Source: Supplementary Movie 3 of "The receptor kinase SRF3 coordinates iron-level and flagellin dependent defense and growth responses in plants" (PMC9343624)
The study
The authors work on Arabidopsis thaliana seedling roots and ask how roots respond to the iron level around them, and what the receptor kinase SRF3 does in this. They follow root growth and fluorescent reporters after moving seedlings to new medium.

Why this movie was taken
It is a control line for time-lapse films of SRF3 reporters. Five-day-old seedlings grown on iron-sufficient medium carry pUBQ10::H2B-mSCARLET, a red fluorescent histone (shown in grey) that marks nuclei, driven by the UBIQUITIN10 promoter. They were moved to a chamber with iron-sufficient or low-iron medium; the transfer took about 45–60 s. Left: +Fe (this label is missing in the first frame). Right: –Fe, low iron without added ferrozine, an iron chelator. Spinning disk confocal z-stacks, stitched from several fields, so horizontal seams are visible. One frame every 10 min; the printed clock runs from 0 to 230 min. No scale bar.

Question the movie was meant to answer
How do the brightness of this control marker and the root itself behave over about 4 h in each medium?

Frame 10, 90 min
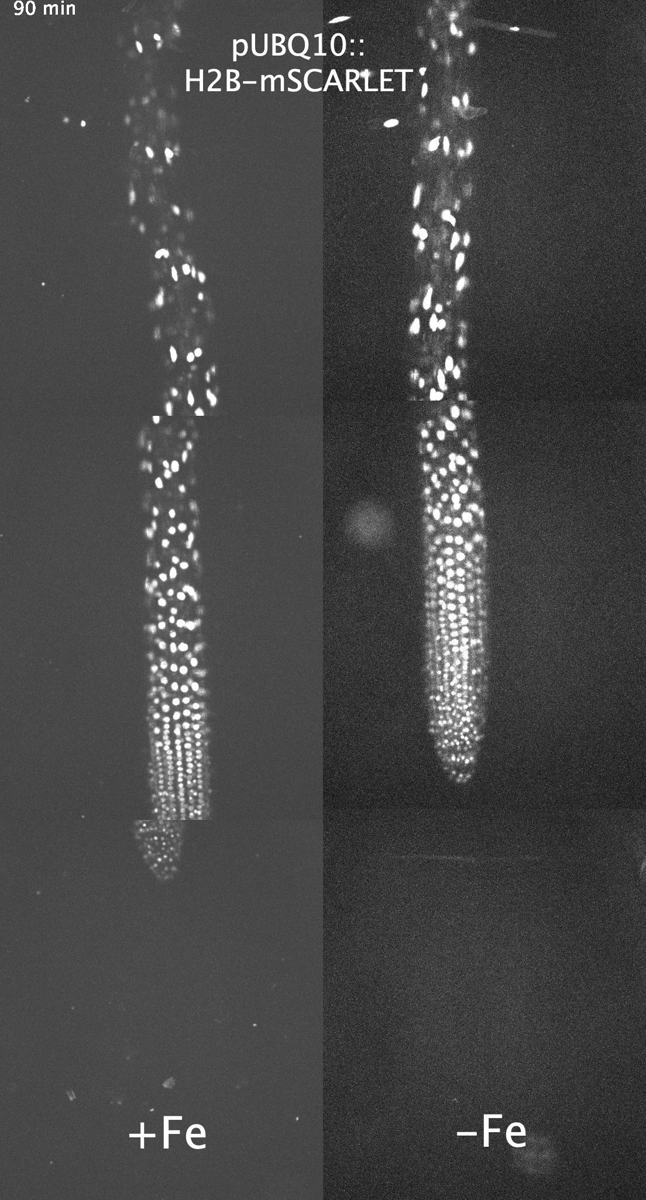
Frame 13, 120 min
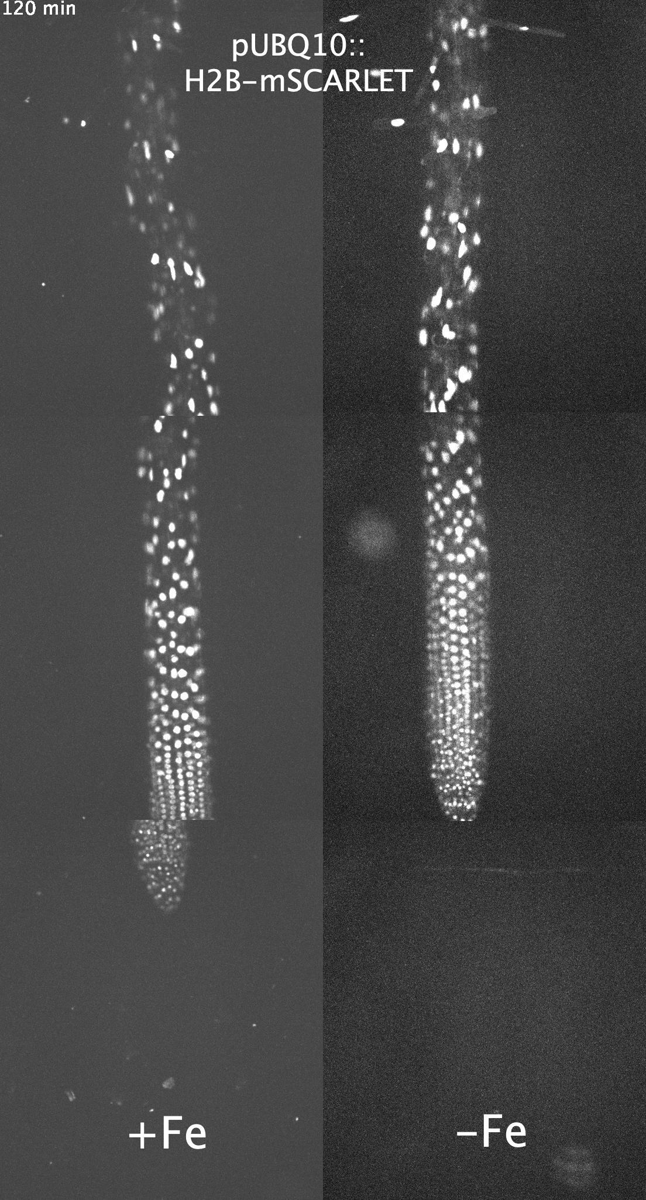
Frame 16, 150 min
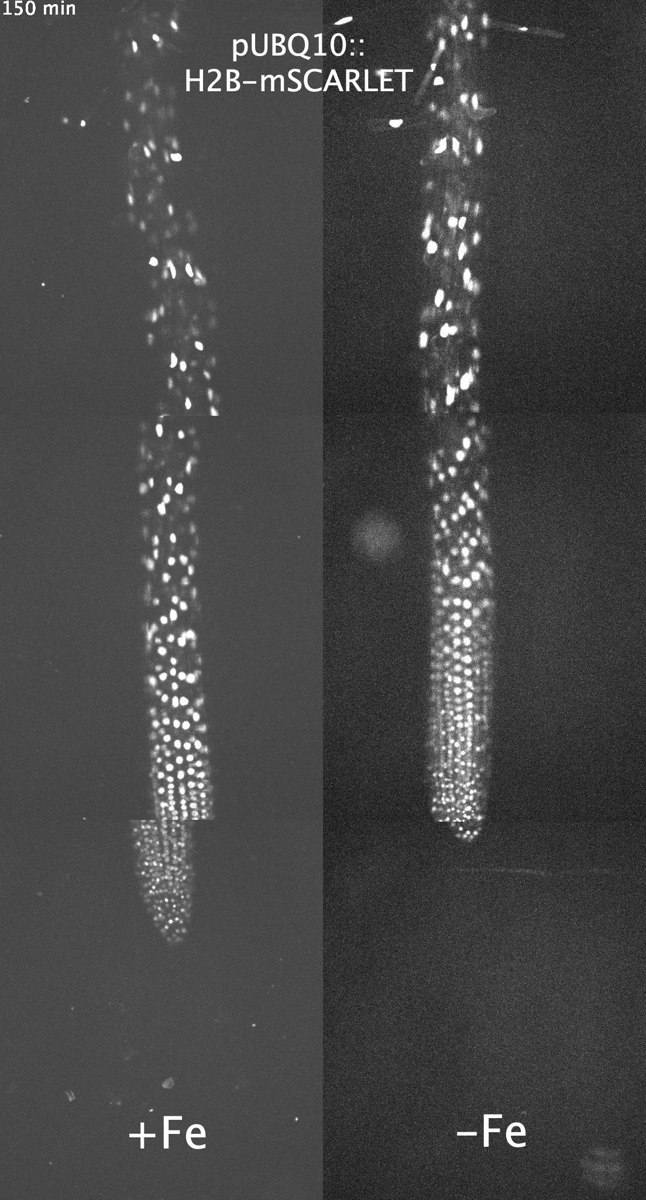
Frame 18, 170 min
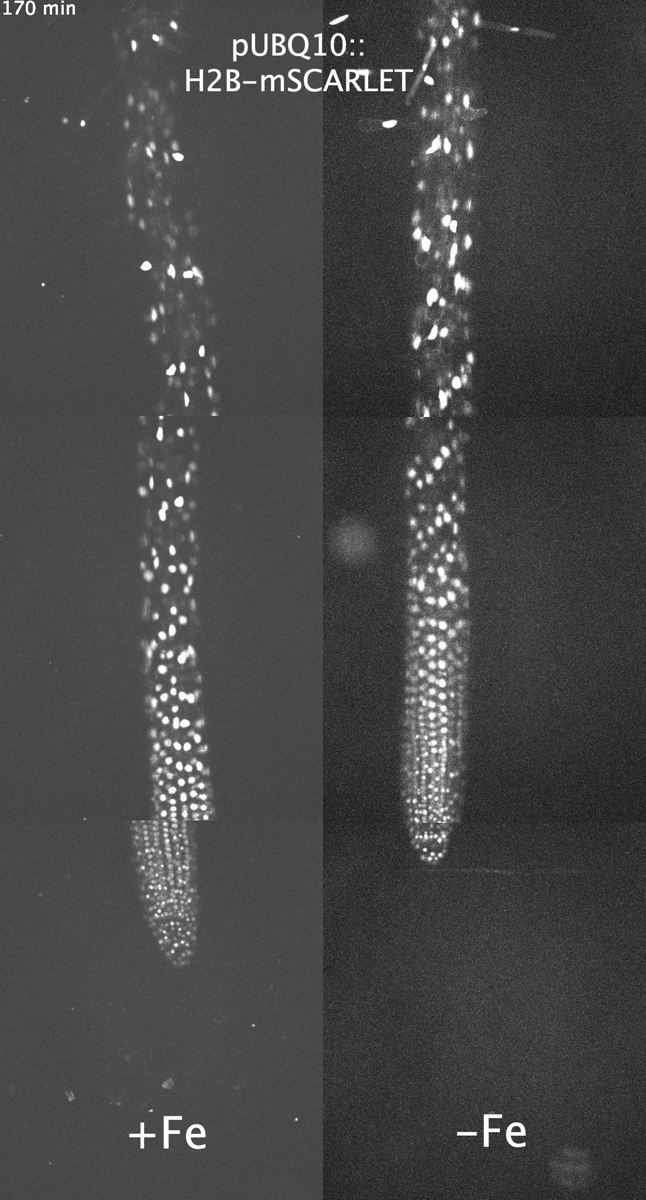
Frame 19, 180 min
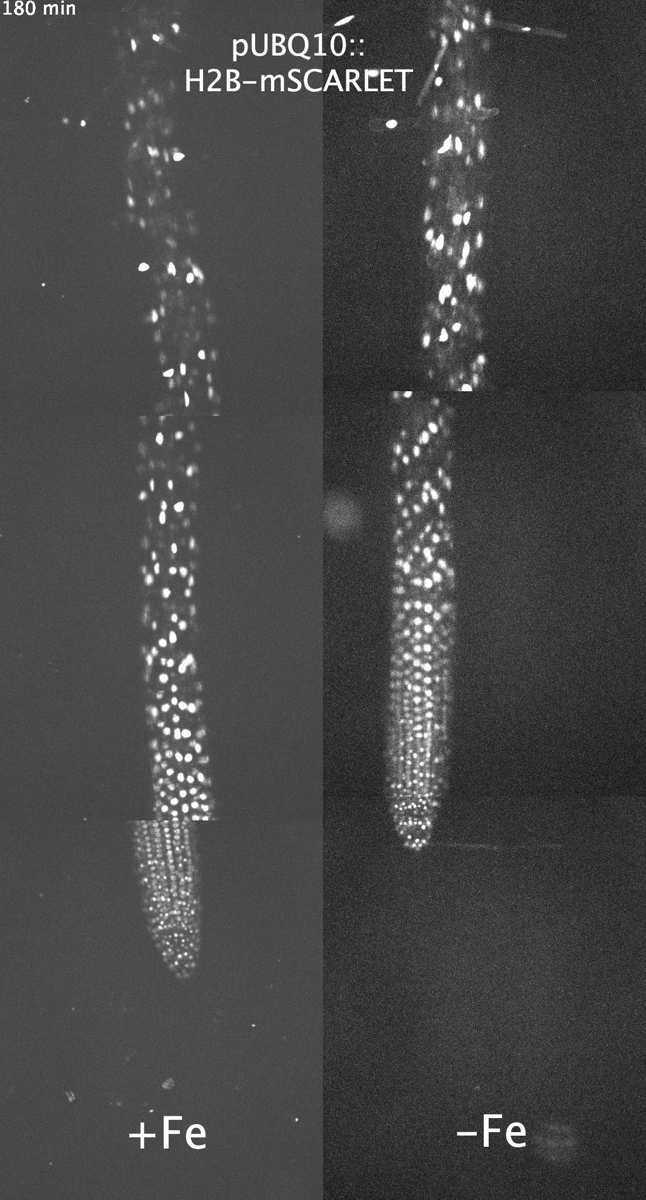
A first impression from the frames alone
Expansion reaches down into the –Fe packed files, which may be losing cells to elongation. In –Fe, nuclei at the upper edge of the files lag behind those lower down, so the files themselves lengthen. In +Fe, nuclei just above the packed files already move almost the full tip distance, so expansion there is confined further shootward. Wide spacing also appears progressively nearer the –Fe tip, and the tightly packed stretch looks shorter late than early. Cells may be leaving division faster than they are replaced, a tipward shift of the transition zone. Sustained tip speed would then be paid for partly by shrinking the meristem, so slowing might come only after the film ends. The strain pattern is seen; shortening is uncertain because the lower files also become fainter, and its link to iron is a guess.

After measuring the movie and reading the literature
Low-iron root's stretching zone shifts little
In one low-iron root the start of cell stretching moved slightly toward the tip in about 80–90 minutes and then held still while growth sped up; across five roots it moved tipward in three and away in two, in both media, so the films do not show low iron using up the dividing zone.

A growing root has a packed zone of dividing cells at its tip and, above it, cells that stretch. The first reader proposed that in the low-iron root stretching invades the packed zone and uses it up. Its two decisive tests, cell counts from the quiescent centre and a +Fe root of equal meristem length, cannot be run on this film. I measured instead how fast nuclei recede from the tip at each distance.

The raw observation holds in part. The upper packed files of the one –Fe root lengthen, at about 15 % per hour 200–250 px from the tip and 20–27 % at 250–300 px. In mid-film +Fe nuclei at 240 px keep pace with the tip slightly better, but at the start the contrast is reversed.

The dynamic part does not hold. In –Fe the place where nuclei recede at 2 px/frame moved from 280 to 252 px by frames 9–12, then stayed at 244–260 px. The frames named by the reader are the stationary ones. The measure can find a shift: in +Fe the boundary travels about 100 px away from the tip as that root slows.

Some evidence favours the reader. Nuclei at 210–300 px in –Fe fall from 46 to 35 and go on falling after the boundary stops; those at 90–210 px fall from 89 to 78, perhaps through fading. Thinning at the upper edge is real and modest, toward the spacing +Fe had throughout. The paper's Supp. Fig. 5a also shows an SRF3 reporter boundary nearer the tip after 2 h with ferrozine.

Other roots do not sort by iron. Expansion moved tipward in 3 of 5 measured roots (Movie 3 –Fe, Movie 5 –Fe and +Fe) and away in 2 of 5 (Movie 3 +Fe, Movie 4 –Fe). That is 2 of 3 in –Fe and 1 of 2 in +Fe: too few to exclude a lean. Movie 5 overexpresses SRF3. Reach and speed change together in 4 of 5 roots; Movie 4 –Fe is the exception.

The source paper measured many roots: after 12 h in low iron, WT meristem length is unchanged (n=26, 28) and elongated cells are shorter. A lasting shrinkage is therefore not supported; a brief early one is not excluded.

The likeliest account is non-steady growth of individual roots, on top of different starting states. Its cause is untested: no untransferred root was filmed. A comparable H2B film, PMC3120859, reports expansion that changes with time and names chamber adaptation as one possibility. I score this low.

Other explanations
1) Low iron shifts the transition zone tipward and depletes the meristem. For: early 28 px shift, continued thinning, –Fe 2 of 3 roots tipward, Supp. Fig. 5a distance reduced at 2 h (a reporter boundary, with ferrozine; not a meristem measure). Against: boundary steady in frames 9–24, speed rises, Movie 4 –Fe opposite, Movie 5 +Fe same direction, WT meristem length unchanged at 12 h (n=26, 28; Supp. Fig. 4q). About 0.12.
2) Starting difference: –Fe began with longer packed files and relaxed toward the spacing +Fe already had. For: spacing and counts converge. Against: one root pair. Overlaps with the best explanation; as a contributor about 0.5.
3) Artefact (fading, seams, stitching). For: lower files fade, jumps are real. Against: strain comes from displacement within one field, small scatter. About 0.05 for the strain; about 0.3 for the shorter-looking packed stretch.
4) Iron-linked early slowing followed by recovery. For: –Fe starts slow here and in Movie 5. Against: Movie 5 +Fe also starts slow (about 4.5 rising to 7) and Movie 4 –Fe starts fast (14.0, falling to 8.6). About 0.08.

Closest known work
PMC3120859 (passages opened), the nearest for the drift in time: H2B-YFP nuclei in one Arabidopsis root every 10 min; longitudinal expansion from ~90 µm behind the tip, falling between the first 21 h and last 8 h, which the authors say could reflect ageing and adaptation to the new chamber. Same: time-varying stretch near the tip seen by nuclei. Differs: 29 h, decline, no iron.
PMC9343624 (source, opened): tests meristem length directly, unchanged at 12 h; endpoint only.
PMC10671601 (passages opened): Arabidopsis velocity profiles, peak strain 23.7 %/h at 0.35 mm, natural variation between roots in peak position, seedlings not transplanted; no iron.
PMC13384898 (passages opened): strain profiles and wall pH; no iron.
PMC11085590, PMC13666039 (abstracts only).
Left as new: only the time-resolved profiles of five roots over 4 h, with no iron conclusion.

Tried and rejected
Raw displacement plots: –Fe fields jump between frames. First anchor scheme gave false negative –Fe speeds in frames 21–23 and biased late +Fe; replaced. Blob-based drift correction failed at the frame 18→20 steps (values –38 and 59.7) and these were left out of reading. Single-frame thresholds noisy, replaced by block means with bootstrap. Late +Fe below ~220 px unreliable because of the seam. Movies 4 and 5 carry an unknown seam offset, so only changes are used, and no scale links them to Movie 3. Movies 6 and 7 viewed only.

